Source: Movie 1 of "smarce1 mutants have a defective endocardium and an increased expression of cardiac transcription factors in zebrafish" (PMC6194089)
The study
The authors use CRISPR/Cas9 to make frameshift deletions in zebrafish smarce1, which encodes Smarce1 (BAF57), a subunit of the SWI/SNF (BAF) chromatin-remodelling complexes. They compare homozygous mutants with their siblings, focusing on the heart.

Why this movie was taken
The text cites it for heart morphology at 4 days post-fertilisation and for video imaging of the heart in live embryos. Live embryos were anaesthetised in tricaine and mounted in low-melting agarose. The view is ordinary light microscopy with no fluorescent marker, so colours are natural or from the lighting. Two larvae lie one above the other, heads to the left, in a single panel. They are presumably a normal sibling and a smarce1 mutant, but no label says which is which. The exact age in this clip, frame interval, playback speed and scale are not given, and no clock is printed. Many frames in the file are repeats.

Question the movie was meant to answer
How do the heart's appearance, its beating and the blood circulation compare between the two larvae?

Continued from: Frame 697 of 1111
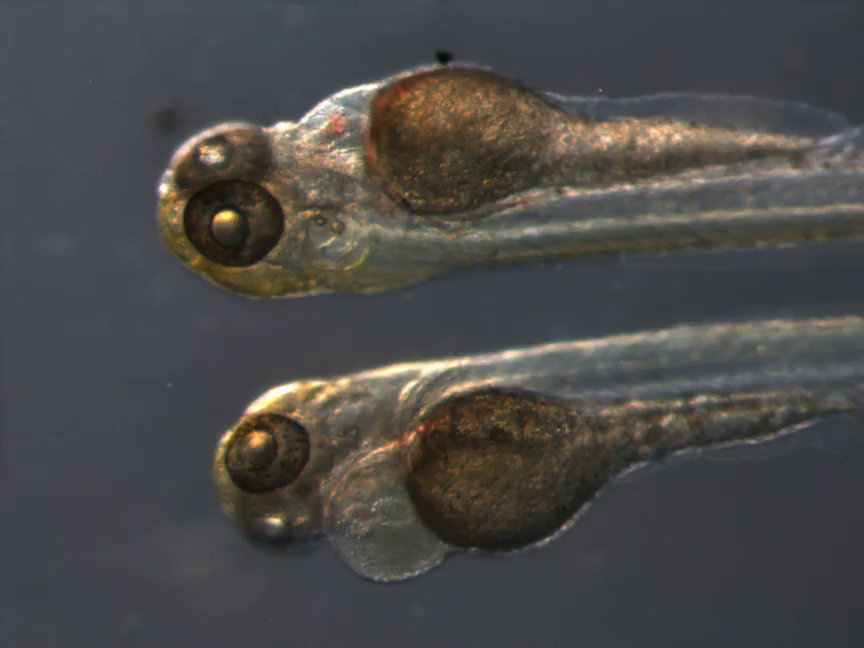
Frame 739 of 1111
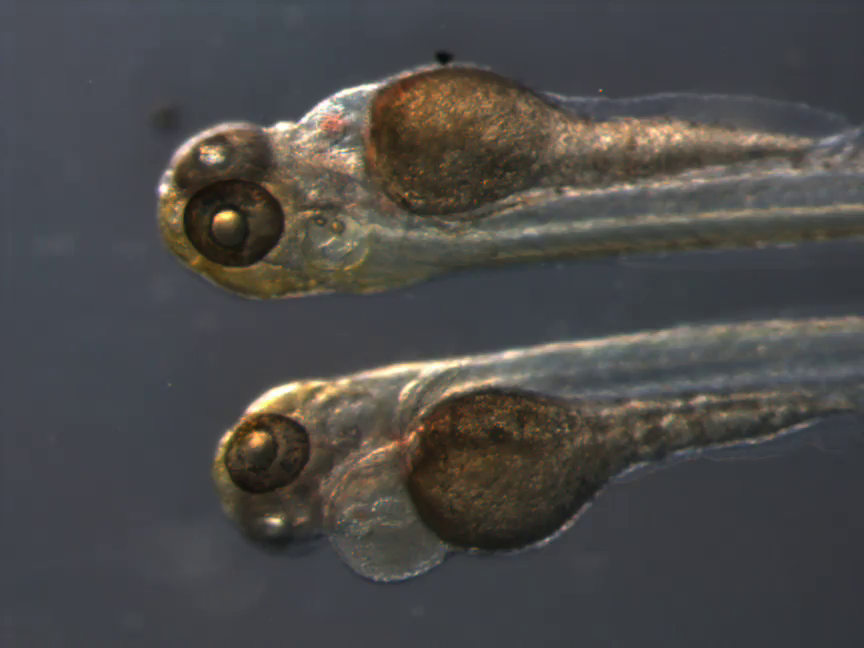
The upper larva's heart finishes the contraction suspected last time and refills. The narrow, intense patch of haemoglobin-rich blood falls to a small, faint spot by the next sample, as expected if shortening cardiomyocytes had gathered the red cells before ejecting them. Blood then returns over several samples, first as a pale patch, then as a broader, stronger pool.

The refilled pool again reaches farther toward the head than the narrow patch did. This repeated link between width and position favours one chamber whose head-side wall moves outward in relaxation and inward in contraction, although overlapping chambers remain possible. A faint pink tail now points from the pool toward the yolk, perhaps blood in the inflow path or atrioventricular canal. The yolk's front rim looks redder when the patch is nearly empty and duller once it refills, which modestly supports alternation, and so a ventricle.

The lower larva's inflow streak, pale heart and oedema persist, with no visible filling cycle.

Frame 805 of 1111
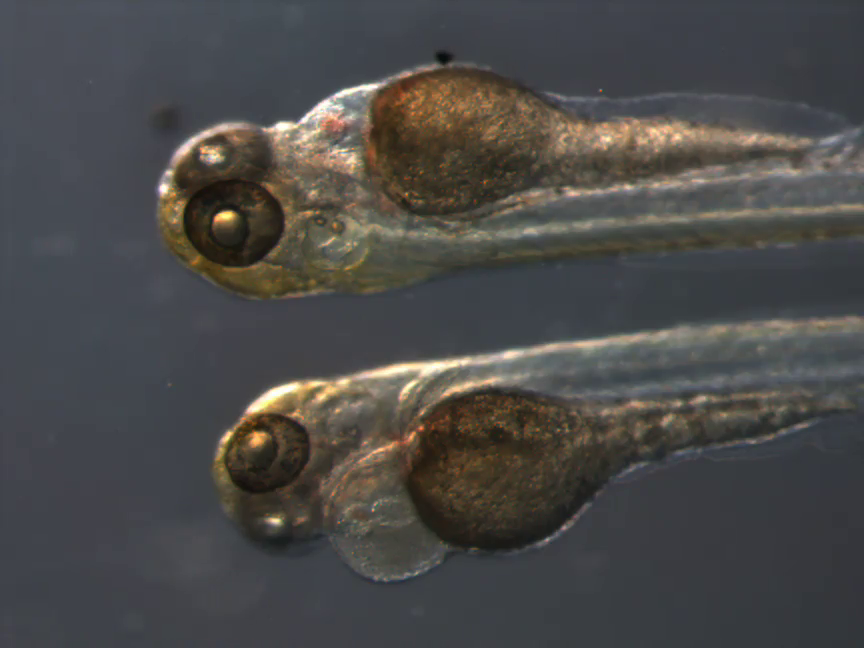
The upper larva's heart repeats the sequence seen last time. Its broad pool of haemoglobin-rich blood draws into a narrow, intense patch nearer the yolk, drops to a small spot by the next sample, then returns pale and spread out before strengthening into a broad patch. The same order and similar spacing reflect a fairly steady rhythm, probably with each action potential driving coordinated shortening and then relaxation. True beats per minute cannot be given because the clip's speed is unknown.

The yolk's front rim again reddens when the patch is nearly empty and fades as it fills. Some pink remains where the heart meets the yolk while the patch is well filled, so the inflow side probably never empties completely. The chamber's identity as the ventricle remains probable, not shown.

The lower larva's heart contracts once, near frame 763, by chance as the upper heart empties. Its head-side wall jerks toward the yolk and relaxes within about 16 frames. The inflow streak and oedema stay unchanged and no filling is visible, so this slow, shallow stroke still moves little or no blood that can be seen.

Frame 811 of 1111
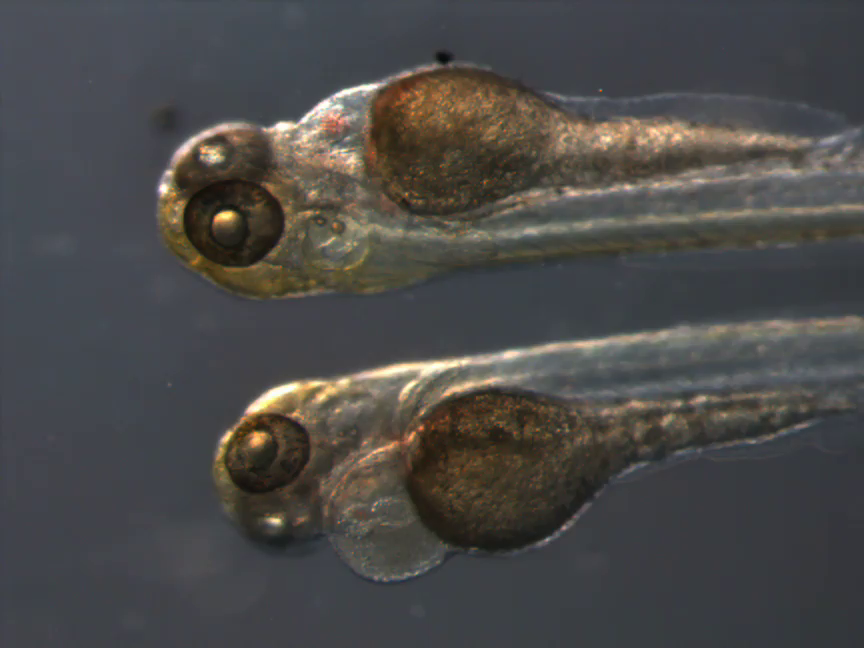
The upper larva's heart stays filled over this short interval. Its haemoglobin-rich patch remains broad and becomes slightly stronger and more streaked, reaching a little farther toward the yolk, with no emptying. The chamber is probably near the end of filling, with the red cells unevenly spread among its inner folds, although changes this small are close to flicker.

On the inflow side, the yolk's front rim is only marginally less red, which is also too small a change to carry weight. It is at the pale end of its range while the patch is full, consistent with blood having already moved from the sinus venosus or atrium into a ventricle. No blood is seen crossing.

The lower larva's heart stays relaxed, and its inflow streak and oedema show no visible change.

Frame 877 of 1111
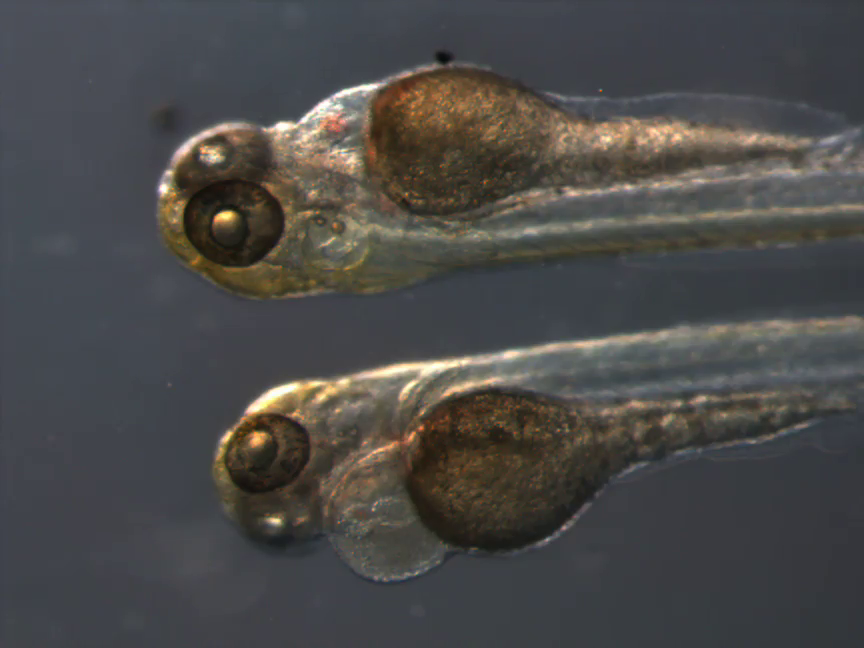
The upper larva's heart contracts and refills, which supports last time's guess that the chamber was near the end of filling. Its broad patch of haemoglobin-rich blood strengthens a little, draws into a small spot nearer the yolk, then fades to a faint, thin trace. Blood then returns as a broad pool and gathers into the compact, intense patch seen now. The chamber is close to full; the narrowing may mean that cardiomyocytes are about to shorten around the red cells again, but no emptying has begun. This order has now recurred several times at similar spacing, which fits a regular rhythm.

The yolk's front rim reddens while the patch is nearly empty and is back near its palest now that the patch is full. That is what a ventricle filling from an inflow chamber beside the yolk would produce.

The lower larva's heart makes no stroke here, and its inflow streak, pale outline and oedema persist without visible filling.

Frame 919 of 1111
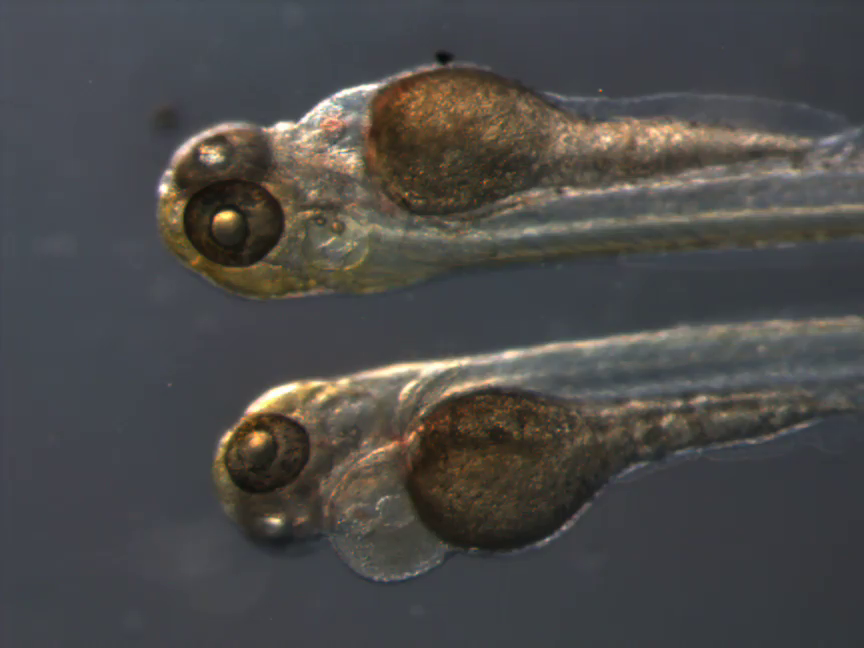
The upper larva's heart completes a contraction and begins to refill. Its compact patch of haemoglobin-rich blood stays strong as it tightens to a small spot, falls to a faint trace, then returns as a flattened, pale-centred ring a little closer to the head. Shortening cardiomyocytes probably expelled most of the red cells. As the wall then relaxes outward, a thin layer of blood may spread toward its edges, though glare on the curved surface could also pale the centre. The ring has now followed near-emptying more than once, which fits early filling.

The yolk's front rim is reddest while the patch is nearly empty and is duller once blood returns. This again favours blood passing from the inflow side into a ventricle, without showing the crossing.

The lower larva's heart is contracting in the current frame. The wall of the chamber beside the yolk has moved away from the head, its edge is sharper and brighter, and its roof bulges upward, all within one new image. This is a real stroke, not flicker, about 156 frames after the last one. No blood visibly fills or leaves the chambers, so poor filling or output remains the best reading.

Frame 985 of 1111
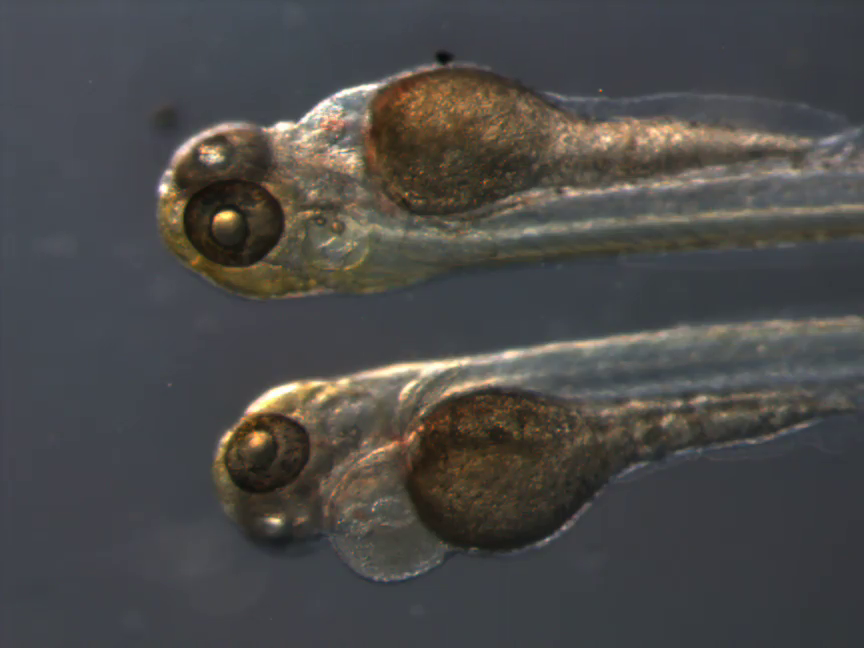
The upper larva's heart fills, contracts and begins to refill, so the pale-centred ring seen last time does appear to have been early filling. The ring closes into a broad, stronger pool of haemoglobin-rich blood, which gathers into a compact, intense spot, drops to a faint trace, and is now a pale, uneven patch spreading toward the head again. Relaxing cardiomyocytes probably admitted the red cells, and coordinated shortening then packed and expelled them. The repeated order and spacing show a regular beat. The yolk's front rim is similarly coloured in the two early-filling states and reddens between them when the patch is nearly empty, so it keeps step with the chamber.

In the lower larva, the heart relaxes from the contraction seen last time. Its wall returns toward the head within about 14 frames and then rests for the remainder of the interval, which is why the outline looks different now. The inflow streak and oedema persist and no blood visibly fills the chambers, so the beat moves little blood that can be seen.

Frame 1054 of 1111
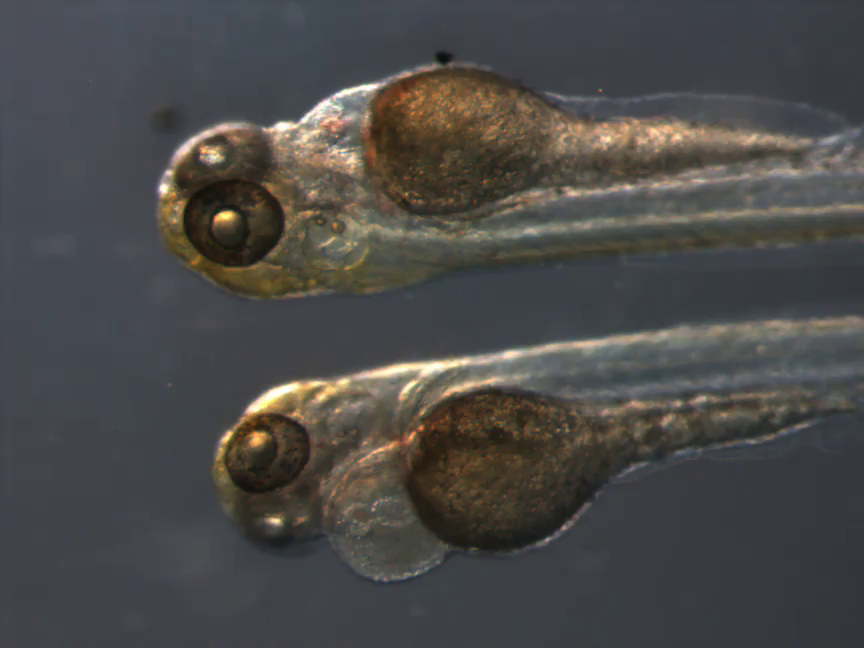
The upper larva's heart runs through another full cycle and ends near where it began. Its pale, spread layer of haemoglobin-rich blood strengthens into a broad pool, gathers into a compact, intense patch, drops to a small spot and then returns pale and broad. Cardiomyocytes probably relax to admit red cells, then shorten together and expel most of them. The return to a similar early-filling state at similar spacing fits a steady rhythm.

Where the heart meets the yolk, the pink tinge is slightly stronger now than in the earlier pale state, probably because the chamber is at a slightly earlier stage of filling and more blood still waits in the sinus venosus or atrium. The rim again reddened as the patch emptied.

The lower larva's heart stays relaxed throughout this upper beat. Its inflow streak and oedema persist without visible filling, so slow, weak pumping or poor filling remains the best reading.

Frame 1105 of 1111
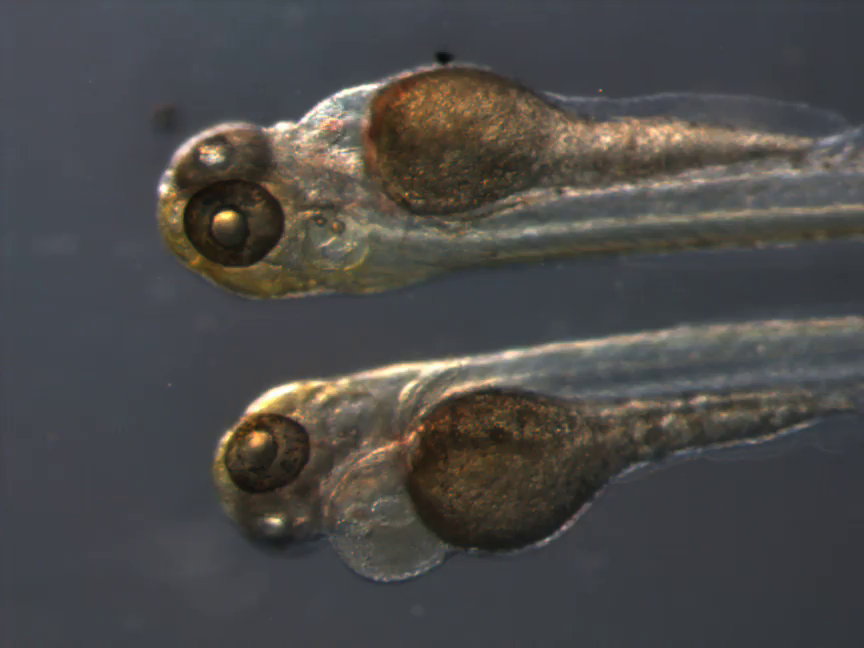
The upper larva's heart fills and contracts once more as the clip nears its end. Its pale, spread layer of haemoglobin-rich blood strengthens into a broad pool, gathers into a compact patch nearer the yolk, then shrinks to the small, fainter spot seen now. Cardiomyocytes probably relaxed to admit red cells, then shortened together to expel most of them. The yolk's front rim is darker and fuller with the patch small, as it has been in every beat, which fits blood collecting upstream of a contracting ventricle. The chamber walls are not resolved, so that identity remains probable.

The lower larva's heart contracts once more, near frame 1071, and relaxes within about 16 frames, while its inflow streak and swollen sac do not change. Throughout the clip one heart repeatedly exchanges blood, while the other makes slow, brief, shallow strokes that move none visibly. The probable mutant is therefore not arrested but most likely has poor filling or output. The movie cannot show whether the defect arises in the heart muscle, the pacemaker, the valves or the inflow.

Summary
The upper larva's heart works as a rhythmic pump. Its cardiomyocytes probably relax to admit red cells, then shorten together to expel most of them. Haemoglobin-rich blood broadens (frames 355, 811), falls to a remnant (517, 1105) and returns. It empties 17 times, about every 66 frames, with a quick drop and slower refill. Blood at the yolk's front rim rises each time the patch empties and fades as it fills. The patch is therefore probably the ventricle and the rim the atrium or sinus venosus, though chamber walls are not resolved. Each beat spans about ten distinct images, which makes a false slow cycle unlikely, but playback speed is unknown and beats per minute cannot be given.

The lower larva keeps a ballooned pericardial sac and a streak of blood at the front of the yolk throughout. Its pale heart does beat: it is relaxing at frame 1 and makes seven brief strokes (139, 295, 449, 611, 763, 919, 1071), about every 155 frames. In each, the wall of the chamber beside the yolk moves by about a tenth of the chamber's length and the chamber rounds up. No blood visibly moves with the strokes.

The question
The movie answers much of it. Appearance differs clearly in every frame: the upper larva has a compact, blood-containing heart, while the lower has severe pericardial oedema and a pale heart outline. Both hearts beat regularly, but the lower one beats about 2.4 times more slowly, spends most of its cycle at rest and makes a shallow stroke. Blood repeatedly refills the upper heart and seems held at the lower heart's inflow. Trunk vessel flow is unresolved here. In the paper's other movie, also unlabelled, red cells stream through the vessels of the upper tail and none move visibly in the lower. The lower larva is probably the mutant; genotype is unlabelled.

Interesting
First, the lower heart contracts without visibly moving blood, while red cells sit beside the yolk. The chamber shortens but also bulges, so it may change shape more than volume. Weak contraction, blocked inflow, failed valves or a closed ventricle could explain this. In another smarce1 mutant, the ventricular wall thickens, its chamber is obliterated and cardiac blood flow is reduced at 96 hours (PMC12426013). I am confident of the beat, moderately of the lack of transport. Fast imaging of gata1:dsRed red cells with a myl7:GFP heart reporter would separate these causes.

Second, the lower rhythm is slow but regular. A slow pacemaker, blocked conduction or greater sensitivity to tricaine could be responsible. The relative rate is clear, its cause is not. Calcium imaging of both chambers, with and without anaesthetic, would test this.

Third, the lower larva's visible eye and head are smaller. Smarce1 loss might affect growth outside the heart, or poor circulation and general delay might be responsible. Measuring genotyped siblings before oedema begins, and restoring smarce1 only in heart muscle, would test this.

